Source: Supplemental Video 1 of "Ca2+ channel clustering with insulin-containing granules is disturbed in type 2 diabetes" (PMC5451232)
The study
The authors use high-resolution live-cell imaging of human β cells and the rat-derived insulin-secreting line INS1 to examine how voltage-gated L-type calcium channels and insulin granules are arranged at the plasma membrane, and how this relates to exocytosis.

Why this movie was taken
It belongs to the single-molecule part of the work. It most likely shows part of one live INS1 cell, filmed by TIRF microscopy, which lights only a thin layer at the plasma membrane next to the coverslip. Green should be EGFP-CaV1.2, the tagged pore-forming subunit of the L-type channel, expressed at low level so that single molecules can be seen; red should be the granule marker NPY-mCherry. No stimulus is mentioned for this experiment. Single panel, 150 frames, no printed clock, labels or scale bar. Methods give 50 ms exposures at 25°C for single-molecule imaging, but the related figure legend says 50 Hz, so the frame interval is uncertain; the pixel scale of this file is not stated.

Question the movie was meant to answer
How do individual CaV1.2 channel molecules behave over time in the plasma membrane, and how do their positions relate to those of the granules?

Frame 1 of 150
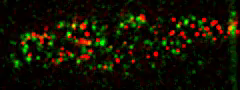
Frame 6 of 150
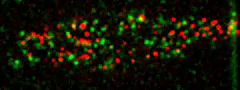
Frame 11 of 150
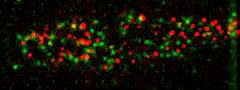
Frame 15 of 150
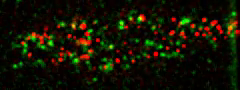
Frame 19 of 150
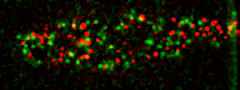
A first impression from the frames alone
A lasting empty patch enclosed by granules and channels. At the left end, granules lie along the upper arc and CaV1.2 spots along the sides and lower border, leaving a centre that stays largely empty of both for the whole movie. Channels on the border brighten, fade and regroup but seldom enter it. The notes do not describe this structure. Inference: an adhesion, dense actin patch or organelle contact could exclude channels and granules, with the border acting as a guide. More simply, the membrane there may arch away from the glass and out of the evanescent field.

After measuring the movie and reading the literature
Sparse patch, not a forbidden zone
In the one cell filmed, a thinly populated patch lasts the whole movie, but calcium channels were detected in it in 49 of 150 frames, several similarly sparse gaps exist in the same cell, and its cause cannot be told from this movie.

What would settle this, a membrane dye, interference reflection or an actin or adhesion label, is not in the data, and there is one cell in one movie. The cause is therefore untested.

What is seen: a patch at the left tip of an INS1 cell, without granules throughout and with fewer CaV1.2 channels than its surroundings. "Empty" overstates it. In an ellipse I drew on the patch there are 53 detections, 50-60% of the cell-wide density and about 18 times the off-cell rate; 14% of same-sized windows are as empty. Channels are detected there in 49 of 150 frames, in every third of the movie; 5 of 8 tracks touching it cross the drawn border, and spots are visible inside around frames 80-110. A smaller off-centre disc is nearly vacant (3 detections, median 62), but it is one of five such discs in this cell. Nothing drifts.

Is that ordinary? Independent tracks scattered at random give 0.15-0.17 near-vacant discs, so five are more than counting noise, and short tracks alone do not explain them. If tracks recurring within about 1.5 px move together, chance gives 3.7 small gaps and 6.0 larger ones, against 5 and 6 seen. But that model makes the counts across the cell too uneven (CV 0.73, observed 0.61), so no simple null fits everything. This keeps lifted membrane (about 25%), which would fit TIRF's roughly 200 nm depth, as a serious rival to uneven sparse sampling (about 60%). Dwelling at preferred sites is reported in the paper, and its density map has similar dark gaps.

A guiding border is not supported. Steps beside the patch are not biased along its edge; the test would have found a planted 30% damping of radial steps in 93% of trials but a 20% damping in only 25%. Inward crossings, 7 of 190, are below the median elsewhere (3.7% against 8.7%) but within the null range. Strong guidance is disfavoured; weak guidance or exclusion is not excluded.

The source passages, Figures 3, 4 and 5 and the supplement do not mention the patch. The nearest papers opened concern channel clustering at granules (the source) and actin confinement of other channels. What remains is that one sparse patch, among several, is outlined by granules in one cell: low interest.

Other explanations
1. Membrane locally lifted from the glass, about 25%. For: it would remove both colours; the near-empty disc is close to the off-cell rate; TIRF excites within about 200 nm; gaps with otherwise even counts fit it. Against: channels are detected in the core in all three thirds; four other gaps would need it too. No membrane image.
2. Adhesion, actin patch or organelle contact that excludes channels and granules, about 8%. For: actin can confine channels; inward steps are somewhat few, 7 of 190 (3.7%) against a median of 8.7% elsewhere, but well inside the null range 0.6-25.7% (17th percentile). Against: 5 of 8 tracks cross the drawn border; no guidance along it (radial/tangential variance ratio 1.22, 78th percentile; null 0.60-1.70). That test would detect a planted 30% radial damping 93% of the time but a 20% damping only 25%, so strong guiding is disfavoured, weak guiding is not. No marker.
3. Bay or hole in the footprint at the narrow end of the cell, about 7%; no outline to exclude it.
4. Filter halo or compression: small contribution. Core green is above the off-cell level (12.2 vs 3.6), so no negative halo makes the gap; but filtering, stated for Fig 5A and inferred for the movie, would hide dim diffuse membrane signal.

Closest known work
Nearest opened: PMC5451232 (source; passages, Figs 3-5, supplement). Same label and cell line; reports channel clustering at some granules and shows a patchy density map; does not discuss voids. What is left as new is only that one sparse patch is outlined by granules, in one cell.
PMC5500227 (opened, passages): cortical actin confines Kv1.4/Kv2.1 channels; actin was imaged, and channels stay within compartments rather than avoiding a micron-scale area.
PMC4195697 (opened, passages): actin restricts directed granule motion in INS-1 cells; no exclusion patch found in the passages searched.
PMC4285862 (opened, passages): TIRF depth, basis of the lifted-membrane reading.
PMC12393827, PMC12803835 (abstracts in search results only, not opened): adhesion-linked scaffolds position granule fusion; targeting, not exclusion.

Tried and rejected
Cannot be run: membrane contact, actin or adhesion label, a second cell. Rejected: drift or duplicate frames; threshold effect; the patch being uniquely empty (1 of 5-8 gaps); independent tracks as a full account (0.15-0.17 gaps expected, 5 seen). Mixed: re-used-site nulls (1.5 px matches gap counts but not the CV; coarser ones over-predict). Not detected: guidance by steps (planted 30% damping found in 93% of trials, 20% in 25%); net displacements near the border (n=15, uninformative); reduced inward crossing (7 of 190, 17th percentile). Searches for exclusion zones in beta-cell footprints: no direct match.

